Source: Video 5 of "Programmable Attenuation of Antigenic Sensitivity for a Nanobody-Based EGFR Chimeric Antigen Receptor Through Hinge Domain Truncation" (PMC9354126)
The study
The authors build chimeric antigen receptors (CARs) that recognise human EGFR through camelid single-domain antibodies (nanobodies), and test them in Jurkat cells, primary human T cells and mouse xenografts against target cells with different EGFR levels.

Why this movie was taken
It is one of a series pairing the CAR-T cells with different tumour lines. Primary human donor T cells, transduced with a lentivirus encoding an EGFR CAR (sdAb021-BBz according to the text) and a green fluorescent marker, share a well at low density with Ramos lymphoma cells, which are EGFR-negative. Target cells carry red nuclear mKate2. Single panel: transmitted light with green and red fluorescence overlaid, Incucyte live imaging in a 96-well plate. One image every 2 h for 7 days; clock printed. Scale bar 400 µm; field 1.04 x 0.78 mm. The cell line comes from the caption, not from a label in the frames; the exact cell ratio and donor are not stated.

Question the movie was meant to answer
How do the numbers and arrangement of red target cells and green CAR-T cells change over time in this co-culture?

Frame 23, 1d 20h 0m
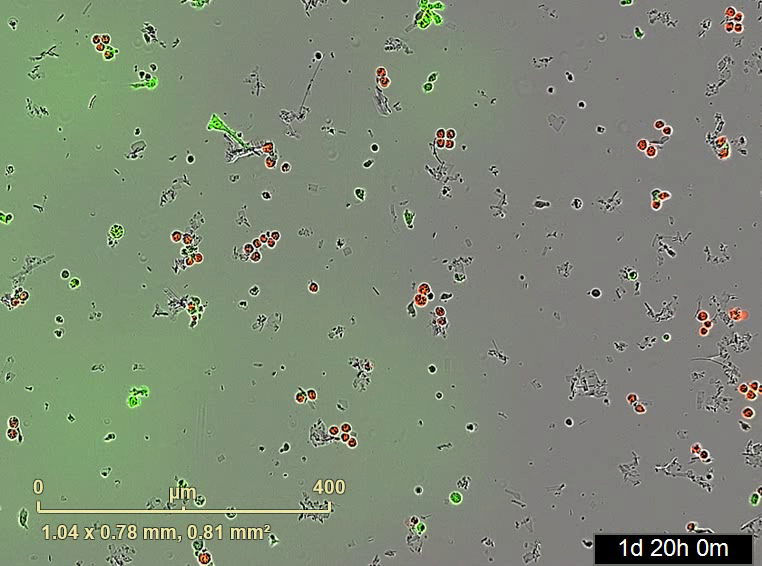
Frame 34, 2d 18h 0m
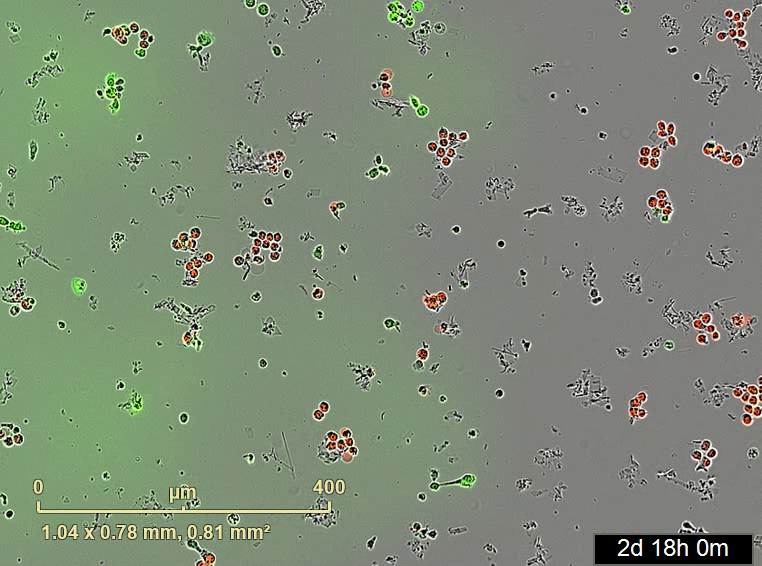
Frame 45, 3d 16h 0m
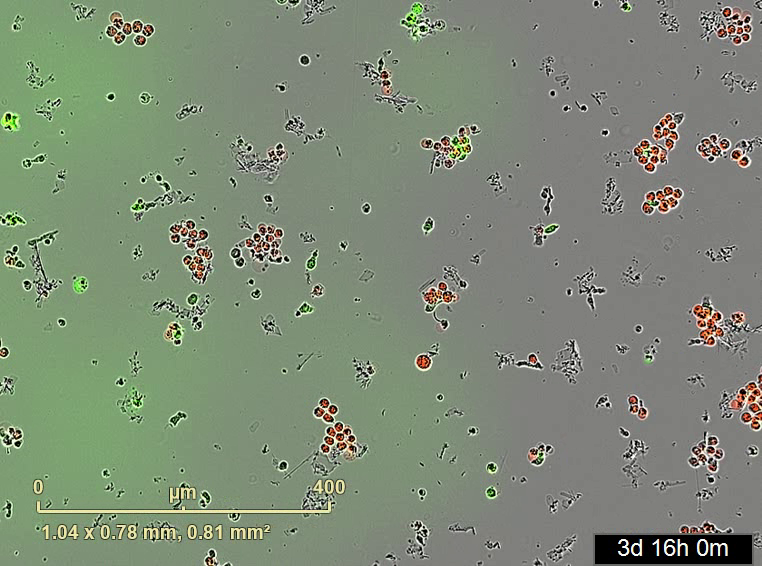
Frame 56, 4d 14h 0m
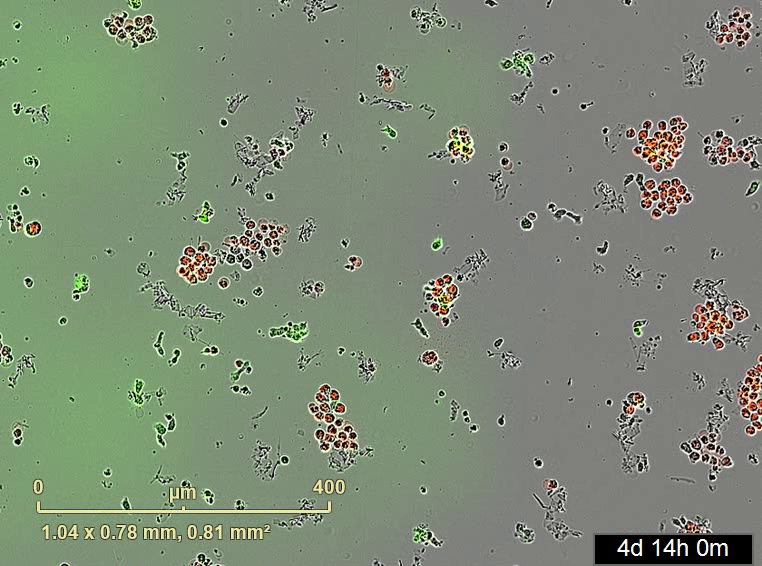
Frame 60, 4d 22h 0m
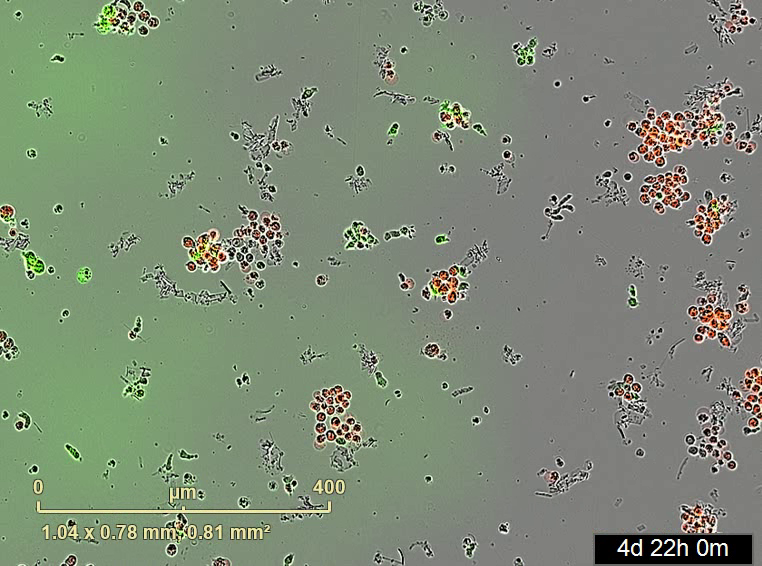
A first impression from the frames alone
A label-free cell holds one spot for days and is replaced there by a radial rosette of unlabelled cells, suggesting local expansion of a marker-negative T cell. Seen: an elongated unlabelled cell lies at nearly the same place from about 1d 14h to 2d 14h. Large rounded or paired cells are there at about 3d 0h to 3d 14h, a short chain by 4d 0h to 4d 14h, and about five or six elongated cells radiating from one centre at 4d 22h to 5d 8h. By 5d 18h the group has gone, leaving a thin thread that stays until about 6d 8h. The notes do not describe this. Inference: the position, enlargement and stepwise increase look like blast formation and clonal division of an untransduced or marker-low T cell, at a time when CAR-marked numbers are flat. If so, expansion here is not driven by the CAR. A native receptor response, residual pre-activation, or loss of marker expression could explain it. The radial layout suggests adhesion at the tails or around a shared core. Two-hour sampling does not prove lineage, so gathering of separate cells remains possible.

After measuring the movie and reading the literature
Unmarked T cell divides, then meets a target
One unmarked, T-cell-like cell on open ground probably became two and perhaps three, but the later "rosette" of six or seven cells very likely took in a faintly red tumour cell from outside, and such growth is ordinary in cultures that contain the T-cell growth factor IL-2 and many T cells without the CAR.

A CAR-T product is a mixture: some T cells carry the receptor and its green marker, others are passengers. This spot asks whether a passenger can multiply away from any target. It is one event, with no lineage proof and no T-cell stain.

The first half holds. In aligned frames an unlabelled elongated cell stays within about 11 µm from 34 to 58 h. It enlarges, is two-lobed at 60 h and a matched pair until about 82 h. At 86 h there is a large round and a small cell; from 90 to 108 h there are three. The first increase looks like division. The second is less safe, because marked and red cells visited at 84-88 h.

The second half was misread. From 100 h a green CAR cell with a faintly red round companion lies beside the group. Between 110 and 112 h the companion leaves and a round faintly red cell appears inside. Red exceeds 2.0 in 8 of 12 later frames and is absent in 4; at the same spot at 56-68 h it is 1.0 in 7 of 7. The companion's own red is weak in most earlier frames. The rosette is about four or five elongated unlabelled cells plus two round ones, at least one probably a dim Ramos. So the first reader's own refutation test is partly met. The group disperses at 134-136 h.

It is not a general expansion of unmarked cells. Of six unlabelled cells in the right half that kept their place from 38 h, one became a family and five small round ones were still single at 94 h. Several others were lost.

Nor is it special to unmarked cells. In this well a green round cell becomes two on open ground at 94-96 h. In the Raji movie, also EGFR-negative, two green cells become about four, their groups merge, reach six or more without a red cell, and are gone from the spot within one interval. Merging there shows that division and gathering both build such clusters.

The source explains why. Cells were CD3/CD28-activated, used around day 10 and kept in 20 U/mL IL-2. Many are GFP-negative. Mock T cells show near-baseline CD69 with Ramos (Supplementary Fig 2D), which weakens a native response. Fig 1H counts only green area, so unmarked growth is uncounted.

Small families from single T cells in IL-2 and clustering of activated T cells are published. I commit to IL-2-supported division of one passenger T cell, then arrival of a Ramos cell; the cause is inferred. "Not CAR-driven" is fair for this cell and ordinary. CD3, CD19 and CAR staining at 5 min sampling, with and without IL-2 and Ramos, would settle it.

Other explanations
1. Gathering of separate motile cells throughout. For: arrival at f56-57, visitors at f43-45, merging marked groups. Against: enlargement and two-lobed figure before the first increase. About 20% for 1 to 2, about 45% for 2 to 3; likely dominant or joint for the last step.
2. Dim Ramos dividing. For: at least one round faintly red rosette member. Against: founder and radiating cells are elongated, unlike the round red colonies. About 5% for the founder.
3. Native TCR response to Ramos. Against: in Supplementary Fig 2D mock T cells of 3 donors show CD69 with Ramos close to no-target levels, far below CAR-T on EGFR+ cells (overnight, bulk), and no red cell touches the founder before it splits. A rare clone is not excluded. About 5%.
4. CAR cell with undetected GFP. GFP and anti-sdAb mostly go together, with a small intermediate scatter. About 10-15%.
5. Debris or dying cells: nearby debris stays granular. Under 3% for the founder.
6. Drift or splice: excluded by debris fiducials.

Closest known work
PMC4673432 (opened at keyword passages), the nearest: hourly time-lapse of single mouse CD4 T cells in microwells with IL-2 and an activating bead. Same: single founders make small families after variable lags; about 10% never divide; lasting bead contact is not needed. Differs: mouse, naive cells, TGF-beta, confined wells.
PMC6143661 (opened at passages): activated CD8 T cells form LFA-1/ICAM-1 clusters. Same: activated T cells holding together. Differs: mouse OT-1 cells, no lineage, no CAR.
Found in search, not opened: PMC4346633 (T-cell division trees), PMC4131875 (IL-2-based bystander expansion in mice), PMC12235364 (single CAR-T cloning).
Left as new: only that this was seen once for an unmarked cell in an EGFR-negative CAR-T co-culture.

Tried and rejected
Drift or splice as cause: rejected. Hidden GFP in the founder: not found, limited by compression. Hand-set boxes for f45 and f56 visitors in a check were misplaced; remeasured in a check (f45 red 5.5, green 26.5). With wide boxes the companion's red before f57 is weak: 0-1.0 at f50-52, 54, 55, and 3.5 and 2.5 at f53 and f56, so its identity with the arriving cell rests mainly on the images. A second unlabelled group (f26-45) mixes with debris and moving cells and is not counted as a repeat. Neighbour counts include debris and are weak. A check loses part of the group at f56 (29 px) and f69.

